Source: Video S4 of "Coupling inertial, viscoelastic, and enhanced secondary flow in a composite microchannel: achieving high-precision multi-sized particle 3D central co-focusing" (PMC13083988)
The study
The authors build a curved PDMS microchannel with semicircular obstacles in the horizontal and vertical directions, and add hyaluronic acid (HA) to the fluid to make it viscoelastic. They test how inertial, elastic and secondary-flow forces together affect the positions of particles and cells of different sizes.

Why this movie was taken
It is part of the test with real cells after work with polystyrene beads. Human white blood cells (about 7 to 20 µm) from healthy donors, with red cells lysed, were suspended in HA-PBS at about 4 to 10 × 10⁵ cells per mL and pumped through the chip (CMC-A, obstacles in both directions aligned). Bright field, no stain or fluorescent marker; single panel, side view. The observation area is a straight 50 × 100 µm channel before the outlet. The camera recorded at 4000 frames per second with 3 µs exposure; playback speed is not stated. Flow rates tested were 20 to 600 µL/min; which one or ones appear here is not stated. No scale bar or readable clock in the frames shown.

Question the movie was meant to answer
Where do the cells lie across the channel, seen from the side, as they flow past?

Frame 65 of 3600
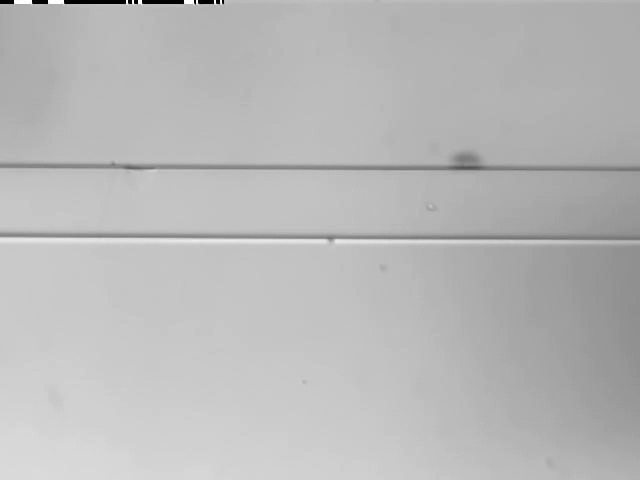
The system is a dilute suspension of living human white blood cells carried through a narrow channel by saline thickened with hyaluronic acid, at 20 µL/min according to the opening caption. Neutrophils, lymphocytes and monocytes normally circulate as soft, roughly spherical cells, and their differences in size and stiffness affect how flow pushes them. From other work, inertial lift drives cells away from the channel centre in shear gradients but repels them from walls, while stretched hyaluronic acid chains generate normal stresses that tend to push cells toward low-shear regions such as the centreline. Upstream, the curves and obstacles should add secondary flows that carry cells across the stream. This straight section reads out the result: whether unlabelled cells of varied size converge on one height or remain spread between the walls.

At this moment, one probable leukocyte lies between the two walls, just off the midline and well clear of both. Its bright centre and darker rim come from refraction. Its width, roughly an eighth of the wall spacing, is about 12 µm, an ordinary leukocyte size, because these walls are probably the 100 µm pair: the companion top view of the chip shows a spacing half as wide. It looks compact, with no obvious stretching along the flow. Its position is compatible with central focusing, but one cell could be there by chance; only repeated passages can show focusing. Its subtype cannot be identified without a stain.

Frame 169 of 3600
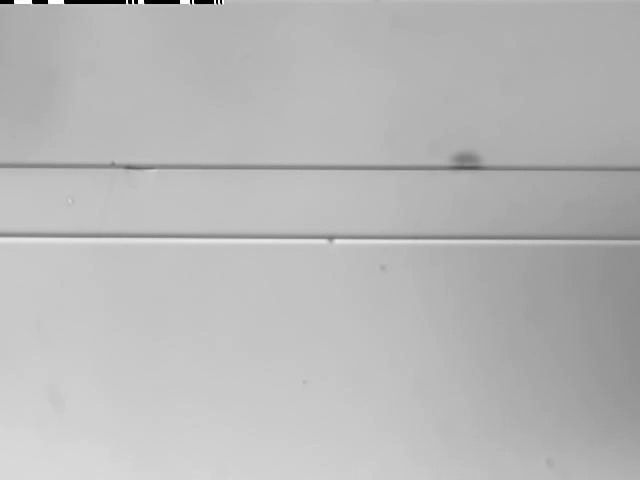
Leukocytes arriving one or two at a time are being carried through the channel in a band around its mid-height, which strengthens the focusing interpretation. All eight sightings fall within about a tenth of the wall spacing of the midline, and none is near a wall. The current cell is almost on the midline; the clearest outlier, at frame 134, passes somewhat closer to the upper wall.

Elastic stress from the stretched hyaluronic acid chains probably drives this centring, with inertial wall repulsion helping. The remaining scatter could reflect differences in cell size or stiffness, or incomplete migration upstream. Some cells look larger and dark-rimmed, others fainter, but depth along the viewing axis could also cause this, so height cannot yet be tied to size.

The cells remain compact, without obvious stretching. Several can be followed across the view: each advances about one wall spacing per camera image and, over four or five images, changes height by no more than about 3% of that spacing. They have therefore almost stopped migrating by the time they arrive here. Some of the eight sightings are repeat views of one cell.

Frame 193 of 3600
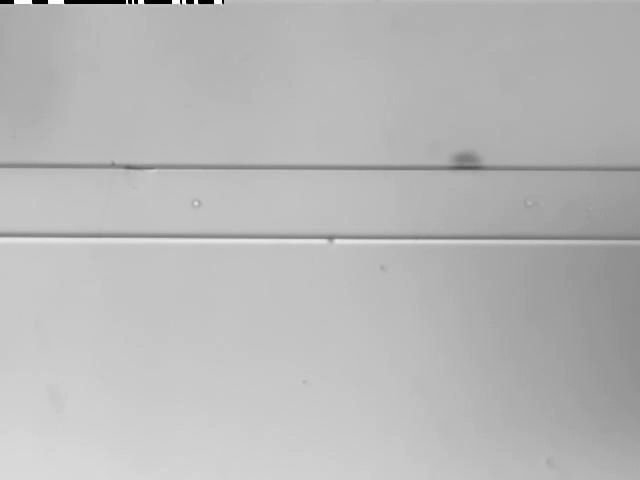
Leukocytes keep arriving already centred and hold the same mid-height band. All six new sightings lie within about a tenth of the wall spacing of the midline, and the two cells now in view are almost exactly on it. Migration therefore seems largely finished upstream, with this straight section carrying an established band.

The paired cells travel nearly five wall spacings apart, too far to push on each other appreciably, so each probably centres independently through its own elastic and inertial forces. One or two cells in view is near the low end of what the stated concentration predicts, about two to five for a view this size, and fewer for centred cells, which outrun the mean flow.

The left-hand cell now has a bright core and crisp rim, while its companion is fainter and one at frame 185 appeared small and dark. That could mean different cell types, but also different depths along the viewing axis. Cells sharing one height may thus still be spread in depth, which this side view cannot settle directly. Despite these differences in appearance, height does not visibly sort them.

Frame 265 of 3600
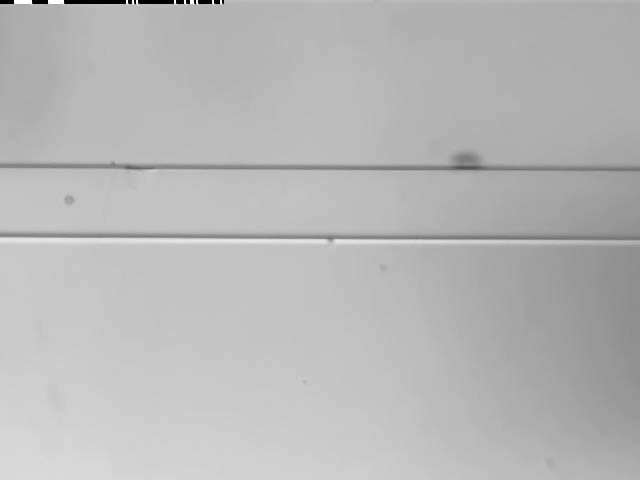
The flow keeps delivering leukocytes near mid-height, with one clear exception. Six of eight new sightings lie within about a tenth of the wall spacing of the midline, including the round, dark cell now in view. The other two, at frames 229 and 241, are the same cell seen again: it travels about a seventh of the spacing below the midline, still well clear of the wall.

This outlier holds its height across the view, so it is not being visibly drawn in over this distance. It moves about a fifth more slowly than the centred cells, as expected where flow falls off toward the walls, and probably lies off-centre in depth too. It looks small and faint. Elastic and inertial lift fall steeply with particle size, so a small lymphocyte, residual red cell or debris would probably centre more slowly, although one case proves little.

At frame 229, a two-lobed body passes close to the midline, tilted to the flow. It still has two lobes at frame 235 and moves as fast as the centred cells. That favours two leukocytes stuck together over a chance overlap in depth, but one deformed cell remains possible.

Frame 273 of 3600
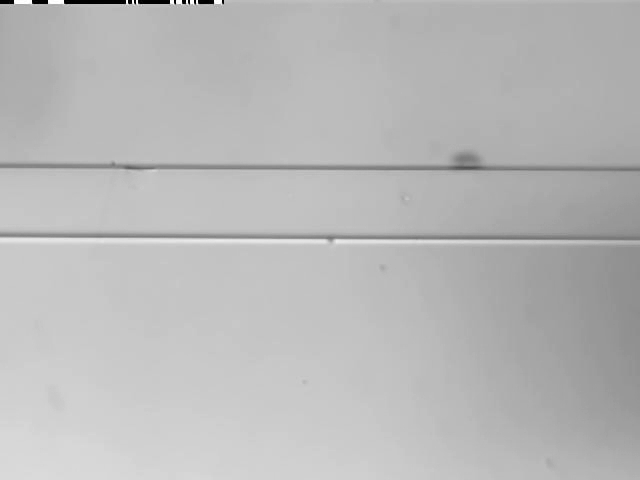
The flow has cleared the round, dark leukocyte and now carries a small, bright-cored body just above mid-height, within about a tenth of the wall spacing of the midline. The band therefore holds, with no sign of cells collecting at either wall. The dark cell had left its previous position by frame 269, but the current body cannot be matched to it.

This body spans only about a tenth of the channel, or roughly 10 µm between walls 100 µm apart. That is an ordinary leukocyte size, so a lymphocyte or granulocyte fits and debris need not be invoked. It looks smaller than the dark cell yet shares the central band, so being smaller does not by itself put a cell further out.

Its bright core, against the dark cell's even disc, may reflect a different depth along the viewing axis rather than a different cell type, so its apparent size is also uncertain.

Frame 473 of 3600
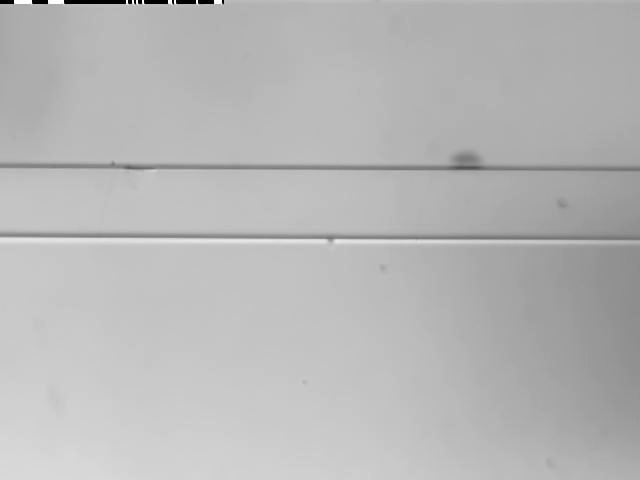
The flow continues to supply leukocytes to the same mid-height band, with no sign of the band drifting. Nearly all sightings after frame 273 lie within about a tenth of the wall spacing of the midline, some above and others below, and the dark cell now in view is almost exactly on it. Three cells, near frames 355, 379 and 397, run slightly further out, between an eighth and a sixth of the spacing below the midline. Stragglers are therefore uncommon but real. Scatter on both sides fits a weak restoring force near the centre, where shear and the elastic stress gradients are probably smallest.

Most cells that can be followed move at nearly the same speed, which suggests that they are centred in depth as well. A few at mid-height, such as the bright-cored one at frame 273, move about a fifth more slowly and probably lie nearer a wall in depth.

Around frame 406, a bright-cored cell and a fainter body travel less than one wall spacing apart. They cross the view with their spacing and heights unchanged, so neither visibly disturbs the other.

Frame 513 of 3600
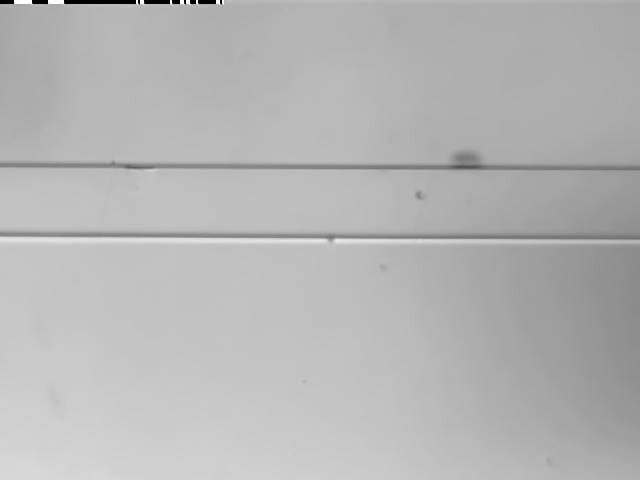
The pump now drives the leukocyte suspension at 50 µL/min, as a caption between the two frames states, so this is a new flow condition. The earlier sightings belong to the 20 µL/min segment and should not be pooled with what follows.

For a 50 × 100 µm channel, this rate gives a mean speed of about 0.17 m/s. Faster flow stretches the hyaluronic acid chains more and strengthens inertial lift, while upstream secondary flows also intensify and could either speed centring or stir cells away from it. Cells also have less time to migrate, so the net effect must be observed.

The first cell in view lies about a tenth of the wall spacing above the midline, clear of both walls. It is compact and dark, with no obvious stretching despite the shear. That height fits the earlier band, but one cell cannot show whether focusing has tightened, loosened or shifted.

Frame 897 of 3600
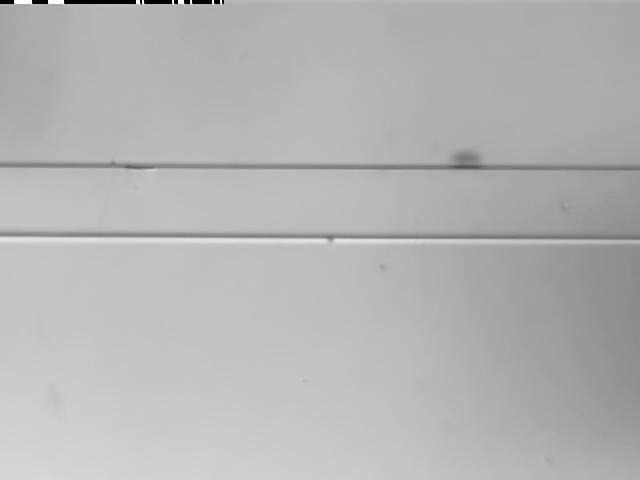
At 50 µL/min the leukocytes are still being held near mid-height, but slightly above it on average. About four-fifths of some 64 clear sightings lie within a tenth of the wall spacing of the midline, and more than two-thirds are on its upper side, typically a twentieth of the spacing above. The largest, darkest cells follow that height most closely; fainter ones scatter further on both sides, and none is lodged at a wall. The band is no tighter than at 20 µL/min. Elastic centring probably still outweighs any inertial push outward, while upstream secondary flow may set the small offset. Tighter focusing of larger cells is expected, because elastic force grows with the cube of particle size in related fluids [PMC11196675].

The cells look round rather than drawn out along the flow, most clearly at frame 769. At the estimated speeds, a cell moves about half to one micrometre during the 3 µs exposure, so motion blur should not hide real stretching. Near the centreline, shear is low, which may spare these soft cells from strong deformation.

The cells range from bright-cored to barely visible, so they may differ in type or still be spread in depth.

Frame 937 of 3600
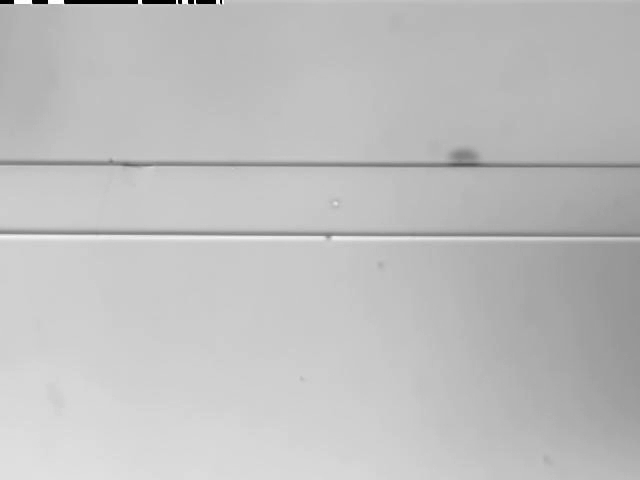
The pump now drives the leukocytes at 100 µL/min, as a new caption states, so the 50 µL/min run has ended and this is a separate condition. Mean speed should double to about 0.33 m/s. Inertial lift should then rise roughly fourfold, while elastic stress may rise less because hyaluronic acid solutions often thin under shear. Stronger secondary flow upstream and half the time to migrate could also change where the cells settle.

The first cell in view still travels within about a tenth of the wall spacing of the midline, slightly below it and far from both walls. Elastic centring may therefore persist, but one cell cannot show that. It is compact and bright-cored, with no visible stretching, although blur at this rate could reach 1–2 µm, enough to obscure slight elongation.

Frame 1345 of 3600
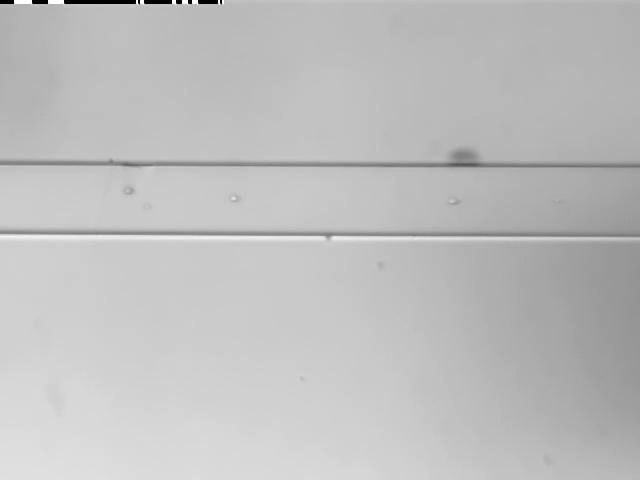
At 100 µL/min the flow still gathers leukocytes around mid-height, now centred on the midline itself. About four-fifths of some 100 sightings lie within a tenth of the wall spacing of it, much as at 50 µL/min, and only a few pass beyond a sixth. The band has therefore not loosened measurably. The largest, darkest cells almost all stay within a tenth, while fainter ones make up the fringe, which fits stronger elastic centring of bigger cells. Elastic stress probably still prevails over inertia and secondary flow.

Five bodies now share the view, about the most expected at the stated concentration. Two travel about 35 µm apart, one above and one below the midline. They could influence each other if they share a depth, but their contrast differs strongly.

The upper one is crisp and dark-rimmed yet nearly a tenth of the spacing off-centre, so such offsets are not confined to faint bodies. The cells look about a fifth longer than high on average, which blur of 1–2 µm could explain.

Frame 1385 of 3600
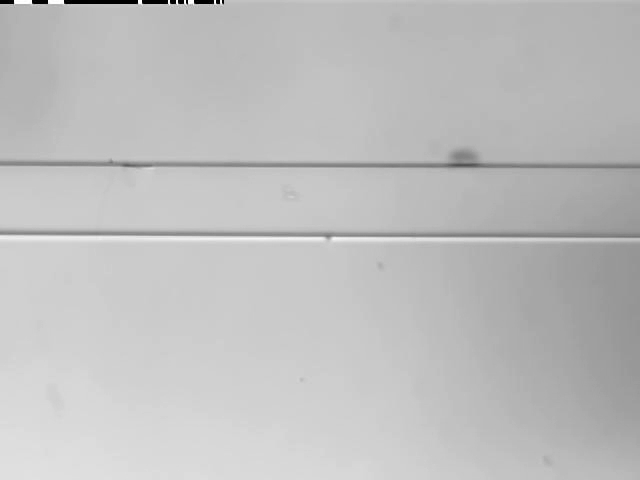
The pump now drives the leukocytes at 200 µL/min, as a new caption states, so the 100 µL/min run has ended and its central band should be kept separate. Mean speed should reach about 0.67 m/s, raising inertial lift roughly fourfold again and strengthening the upstream secondary flow, while cells have half the time to migrate. If shear-thinning hyaluronic acid cannot raise its elastic stress as fast, inertia and mixing could begin to pull cells off centre.

The only body in view does not yet show that: it travels about a tenth of the wall spacing above the midline, far from both walls. It is faint and about 20–25 µm long, with two uneven parts, so it is larger than a typical single leukocyte. It could be a stuck pair, two cells overlapping in depth or one deformed leukocyte, but low contrast, compression and blur of perhaps 2–4 µm prevent a choice. One passage cannot show whether the band has widened.

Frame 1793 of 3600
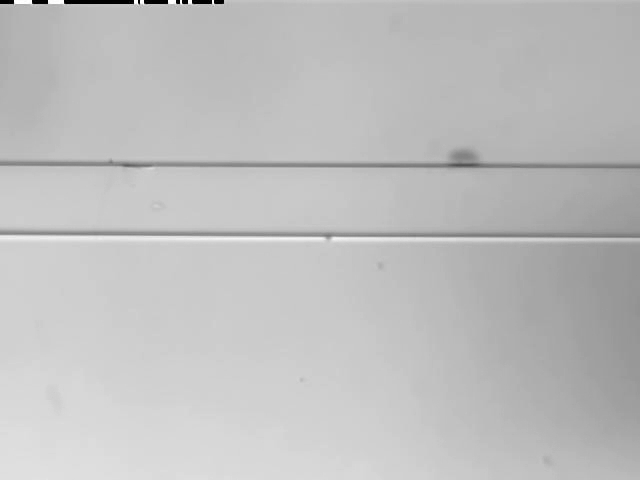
At 200 µL/min, the flow still confines nearly all leukocytes to the central third of the channel, but the band has widened. About two-thirds of some 70 sightings lie within a tenth of the wall spacing of the midline, against four-fifths at 100 µL/min, and most of the rest sit between a tenth and a sixth away, both above and below. Large, dark cells now scatter as widely as faint ones, whereas at 100 µL/min they stayed close to the midline. The outliers are therefore not just small or poorly resolved bodies.

Elastic centring and wall repulsion probably still keep cells off the walls, while stronger inertial lift, upstream mixing or shorter migration time spreads them. The spread on both sides of the midline would suit an outward inertial push, but the movie cannot separate these causes.

The current cell looks about 20 µm long and 12 µm high along the flow, and cells at this rate average about 1.3 times longer than high. Shear may be stretching them, but 2–4 µm of motion blur could account for much of that shape.

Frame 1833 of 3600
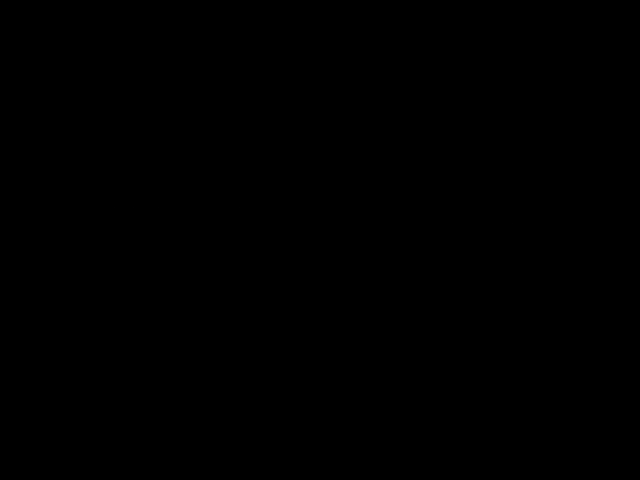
The pump setting moves to 300 µL/min, as a caption states before the screen goes blank, but no leukocytes have yet been shown at this rate. The 200 µL/min run therefore closes with nearly all cells in the central third and about two-thirds of them within a tenth of the wall spacing of the midline, a wider band than at 100 µL/min.

Mean speed should now reach about 1 m/s, with inertial lift roughly doubling and migration time falling by a third. If shear-thinning hyaluronic acid can no longer keep pace, cells should start appearing further from the midline; if elastic centring still prevails, the central band should persist.

Each cell would probably cross the view within two to four camera exposures at 4000 frames per second, so its height can be read but little of its sideways drift. Blur of perhaps 3–6 µm, up to most of a small lymphocyte's width, would also make stretching by the flow hard to recognise.

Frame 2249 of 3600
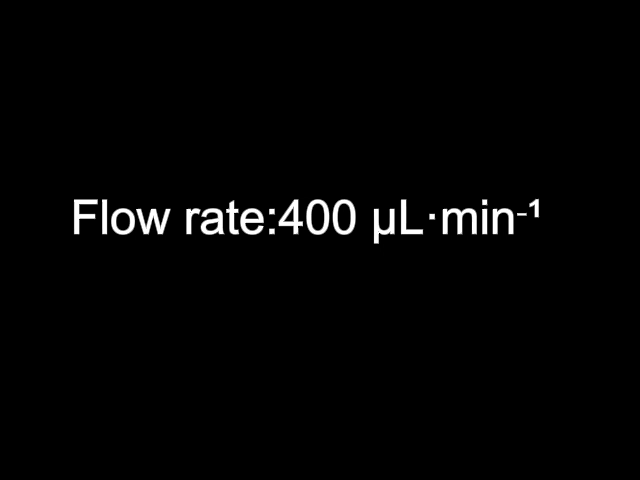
At 300 µL/min, the central band widens again, and some leukocytes now travel outside the central third. Of about 68 sightings, half lie within a tenth of the wall spacing of the midline, a third between a tenth and a sixth, and about one in six further out, reaching a fifth above or below. Crisp, dark cells are among the outer ones, at frame 1999 below the midline and frame 2083 above it. Others, at frames 2110 and 2180, still run close to the midline.

Elastic stress from hyaluronic acid probably still holds some cells at the centre, while inertial lift or upstream mixing displaces others almost equally to both sides. In other shear-thinning polymer solutions, fast flow reverses the elastic force near the centre and, with inertial lift, pushes particles outward [PMC9781382]; that could be starting here, but only position is visible.

The cells look drawn out along the flow, averaging about 1.4 times longer than high, and up to twice in the one at frame 2180. Shear may stretch these soft cells, but the expected motion blur could explain much of it.

The new caption now sets 400 µL/min, or about 1.3 m/s mean speed; no cells have yet appeared at this rate.

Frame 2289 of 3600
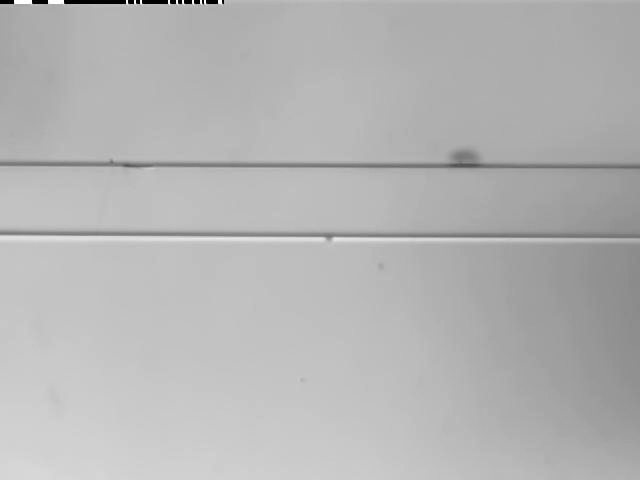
The 400 µL/min flow has begun, but no leukocyte can be made out between the walls at this moment, so there is no evidence yet on whether the central band survives at this rate. At the stated concentration, this stretch of channel should hold about two to five cells, or one to two if they are centred and outrun the mean flow, so an empty view is possible but not typical. Faint, defocused cells could also be missed.

Earlier clips are assembled from selected moments: the camera's frame counter, embedded in the image, jumps irregularly, and almost every moment contains a cell. An empty view here therefore cannot be read as fewer cells than before.

At a mean speed of about 1.3 m/s, cells near the centreline would cross the view in about one and a half to three camera intervals, and could be blurred by 4–8 µm, comparable to a small lymphocyte's diameter.

The small dark speck on the lower wall line is probably a wall defect or debris rather than a cell pushed outward. If it stays fixed, it cannot count as evidence of migration to the wall.

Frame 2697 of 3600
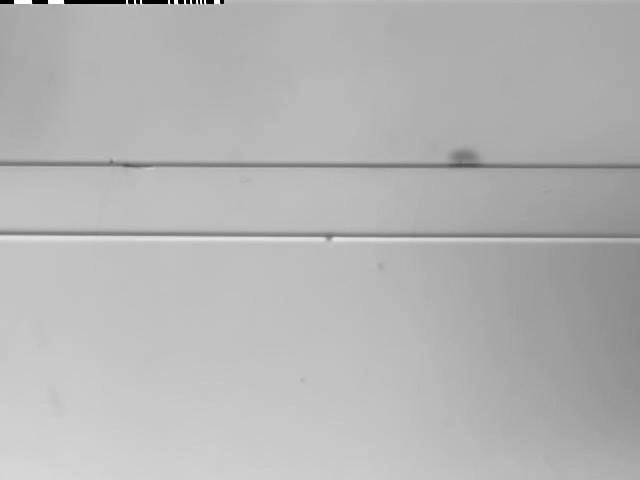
At 400 µL/min, the central band breaks down: leukocytes now travel at nearly every height, including close to both walls. Of about 25 sightings, only a quarter lie within a tenth of the wall spacing of the midline, for example at frames 2437 and 2647, and almost half lie beyond a sixth. At frame 2359 a streaked body runs about a sixth of the spacing from the lower wall; now a faint one lies about a fifth from the upper wall, with another nearer the midline. Crisp, dark cells also run far above the midline at frames 2461 and 2545, so the outer bodies are not only small cells or debris.

The outer heights lie near where inertial lift and wall repulsion balance in other channel flows, about 60% of the way from centre to wall. Inertia may therefore be overtaking the elastic stress of shear-thinning hyaluronic acid, although upstream mixing with little time to refocus would also scatter cells.

This clip plays consecutive moments, only about 65–70 ms in all, so it holds fewer cells than the selected moments before it. The cells are elongated along the flow, as blur alone could produce. The speck on the lower wall has stayed fixed, confirming it is no migrating cell.

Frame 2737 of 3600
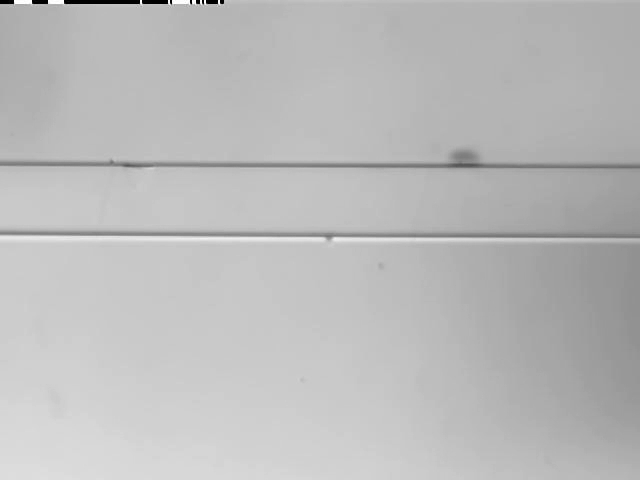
The pump now drives the leukocytes at 500 µL/min, as a new caption states, but no cell can be made out between the walls in the first view at this rate. The 400 µL/min run therefore closes with cells scattered over most of the channel height, and whether inertia or upstream mixing undid the elastic centring there remains open.

Mean speed should now reach about 1.7 m/s. Inertial lift should rise by about half again, while cells have a fifth less time to migrate. If inertia is winning, cells should gather away from mid-height on both sides; if mixing dominates, they should stay spread out; a return to the centre would mean elastic stress has recovered.

One empty view shows none of these outcomes. Blur of perhaps 5–10 µm would also spread a small lymphocyte's contrast along the flow, making a faint, defocused cell easier to miss.

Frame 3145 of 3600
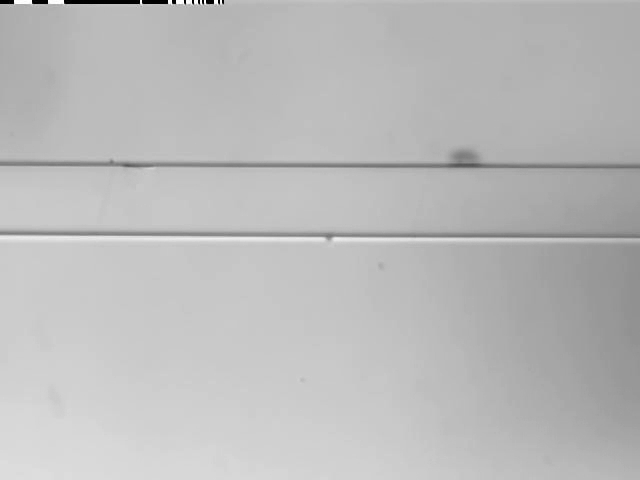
At 500 µL/min the leukocytes remain scattered between the walls, with no return to a tight central band. Of about 16 readable sightings, a third lie within a tenth of the wall spacing of the midline and most of the others reach out to a quarter, above and below. Crisp, dark cells show both cases: near the midline at frames 2761 and 3085, below it at frames 2767 and 2779, and above it at frame 2953. The faint spot at frame 3009 is one of the more central bodies. Elastic centring therefore probably still acts on some cells but no longer gathers them, while inertial lift or upstream mixing spreads the rest.

Only about one view in five contains a readable cell, fewer than the stated concentration predicts. Motion blur, defocus and compression probably hide many leukocytes, and settling in the syringe or tubing could also have thinned the suspension; nothing here shows damage. The cells average about one and a half times longer than high, which blur of 5–10 µm could produce. Nothing has visibly accumulated at either wall, and the fixed wall marks are unchanged.

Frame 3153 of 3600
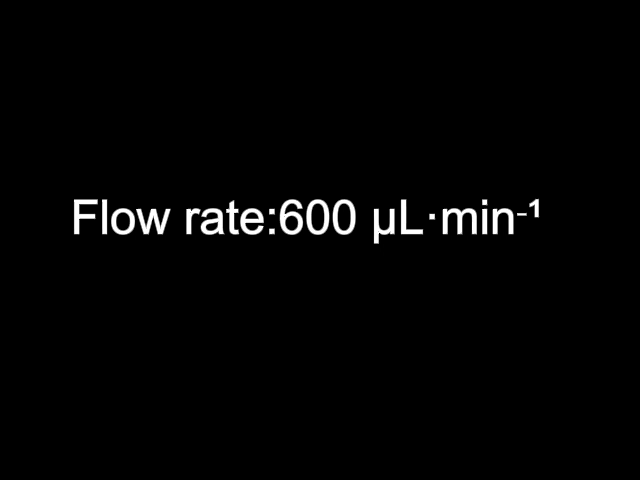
The pump now drives the leukocytes at 600 µL/min, the highest rate tested, but only the caption has appeared, so no cell's position can yet be read. The 500 µL/min run closes with cells scattered on both sides of mid-height, only about a third of them near it.

Mean speed should now reach about 2 m/s. Inertial lift should rise by a little under half again, while cells have a sixth less time to migrate. If inertia dominates, cells should avoid the midline and travel part-way toward the walls; if upstream mixing dominates, they should fill the height; if hyaluronic acid's elastic stress still holds, they should stay near the centre.

Shear near the walls is probably strong enough to deform soft leukocytes, whereas cells kept central would largely escape it. Blur of perhaps 6–12 µm would hide such stretching and make small cells hard to detect, so an empty view here would not mean the flow carries none.

